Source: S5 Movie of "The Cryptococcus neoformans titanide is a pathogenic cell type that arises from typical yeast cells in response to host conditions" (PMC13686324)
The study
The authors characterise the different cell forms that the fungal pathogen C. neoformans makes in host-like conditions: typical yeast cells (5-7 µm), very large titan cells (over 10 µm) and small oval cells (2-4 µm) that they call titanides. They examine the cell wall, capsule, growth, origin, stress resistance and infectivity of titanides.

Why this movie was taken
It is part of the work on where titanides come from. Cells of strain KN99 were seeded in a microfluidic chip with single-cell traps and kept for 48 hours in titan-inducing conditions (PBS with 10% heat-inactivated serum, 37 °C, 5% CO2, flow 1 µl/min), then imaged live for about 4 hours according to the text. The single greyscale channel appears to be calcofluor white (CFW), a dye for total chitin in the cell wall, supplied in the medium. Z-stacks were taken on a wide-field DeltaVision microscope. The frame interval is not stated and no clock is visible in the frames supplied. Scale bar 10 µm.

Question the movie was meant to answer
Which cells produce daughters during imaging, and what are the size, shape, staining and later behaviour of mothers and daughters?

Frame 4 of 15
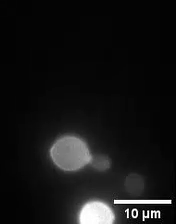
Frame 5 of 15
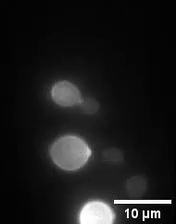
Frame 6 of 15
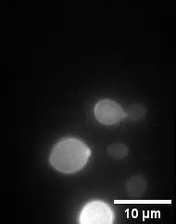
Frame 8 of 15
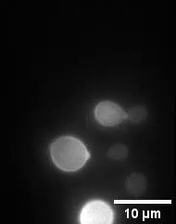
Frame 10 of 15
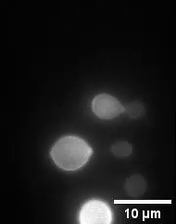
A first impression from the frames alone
After wall separation the cells move to a limited spacing and stay there, with beak and daughter still facing each other. Frames: in pair 1 the wall gap goes from a neck (frame 4) to about 2 µm (5), 2.7 (6), 2.8 (8), and about 3 µm by frames 10 to 15. In pair 2 it goes from a thin line (12) to about 1 (13), 1.7 (14) and 1.8 µm (15). Both gaps open fast, then slow. Daughter 1 keeps her tapered end roughly toward the beak for ten frames, and pair 2 turns together in frame 15. Simple washing away would predict growing distance and tumbling. Inference: capsule between the cells may act as both spacer and tether, perhaps swelling into the cleft once the septum is cut and pushing the walls apart to about two capsule thicknesses. Capsule is not stained, the frame interval is unknown, pair 2 has few frames after opening, and trap geometry or steady flow could also hold the cells.

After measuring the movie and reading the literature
Freed daughter yeasts jump apart, some then settle
In all five Cryptococcus births measured in serum medium the freed daughter moved 1 to 6 micrometres from its mother within one frame, but a settled distance was clear in only two, and the likely cause, unstained capsules that cannot overlap, was not tested.

What would decide the cause is missing: capsule was not stained in these films, no acapsular cells were filmed, and flow was never stopped. Fig 8 of the paper could not be opened.

Cryptococcus cells wear a water-rich capsule that calcofluor does not show. The first reader saw freed daughters move to a limited distance and stay in both pairs, and suggested capsule as spacer and tether.

In pair 1 this is right. The wall gap is about 2 µm in the first frame after separation, 2.9 in the next, then 2.5-3.4 µm for nine frames; centre distance agrees. In pair 2 the gap is 1.0, 1.6 and 1.8 µm and still rising at the end. So 1 of 2 pairs settles.

One dim cell with no visible birth link keeps 2.9-3.6 µm from daughter 1 in 12 of 12 frames. A steady gap therefore needs no mother-daughter bond. Mother 1 and daughter 1 move together more than with this cell (r = 0.83 against about 0.3), but over six steps, and pushing would do the same.

In two other serum movies, three births picked by eye all open quickly. In S1, trap A goes to 3.3 and levels at 4.2-4.4 µm; trap B goes 4.2, 4.9, 5.6 µm as the next bud appears; a standing pair holds 3.5-3.7 µm while both cells grow. In S4 a titan daughter goes from 0.6 to 5.7 and then 5.2 µm. In total 5 of 5 serum births open by 1 µm or more in one frame, and 2 of 5 clearly level off. One YPD daughter (S2) stays within about 1.5 µm, but the fit was unstable and temperature and chip differ. S3 is identical to S2.

The paper gives titanide capsule as 1.3 ± 0.5 µm, less than on typical and titan cells. Two layers predict at least about 2.6 µm, which fits pair 1 but not pair 2 within the film. Capsule as spacer is the best guess, about 60%; flow or trap geometry is a serious rival at about 25%. Tether is weak. Active swelling is untested.

The passages read report no such distances. The nearest opened paper, a review, already says that the bud leaves with its capsule separate from the parent's. What remains is a few live time courses of a known kind of event.

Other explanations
Flow or trap geometry sets where cells come to rest, about 25%. For: chips are perfused, pillars are outside the S5 crop, flow direction is unknown, and gap sizes vary from 1.8 to 5.7 µm, as no single spacer would predict. Against: the S1 standing pair holds 3.5-3.7 µm while both cells grow, and the lower-right S5 cell holds its gap. Not testable without changing the flow.
Capsule as tether, about 10%. For: r = 0.83 over 6 steps and the kept orientation. Against: the same gap exists to a cell with no visible birth link, and in S1 trap B the gap widens as the next bud appears. Pushing would also give correlated steps.
Image artefact as the whole effect, about 5%. Blur and compression may shift edges by a few tenths of a µm (inference), but pair 1 centre distance shows the same step. Projection also matters: Z-stacks in a 20.4 µm deep chip mean true 3D gaps may be larger.

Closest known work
Nearest opened: PMC6779390 (passages), a review stating that the bud leaves through a tunnel in the parent capsule with its own capsule intact and separate. Same: two separate capsules after budding. Left as new: live gap time courses for five births, only some of which settle.
PMC7957021 (passages): electron microscopy; pointed wall at the budding site and a capsule barrier on both cells. Same: beak and capsule at the neck. Differs: fixed cells.
PMC4478440 (passages): review; antibody binding traps daughters in a sac of parental capsule, citing Cordero 2013. Same: capsule mechanics matter for release. Differs: antibody-treated.
Not opened: Cordero 2013 (PMC3529781, not in the collection) and Zaragoza 2006 (not found). Either may already show this.

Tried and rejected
Half-maximum segmentation broke on dim daughters and defocused mothers. Pair 2 gaps before frame 12: method failure. S3 as YPD control: duplicate of S2. Dye exclusion by capsule in the CFW haze: only smooth glare fall-off. Claim dropped on recheck: that both S5 pairs, or serum births in general, settle at a set distance. Claim dropped: that larger mothers have larger capsules; the passage read compares titanides with the other two types.

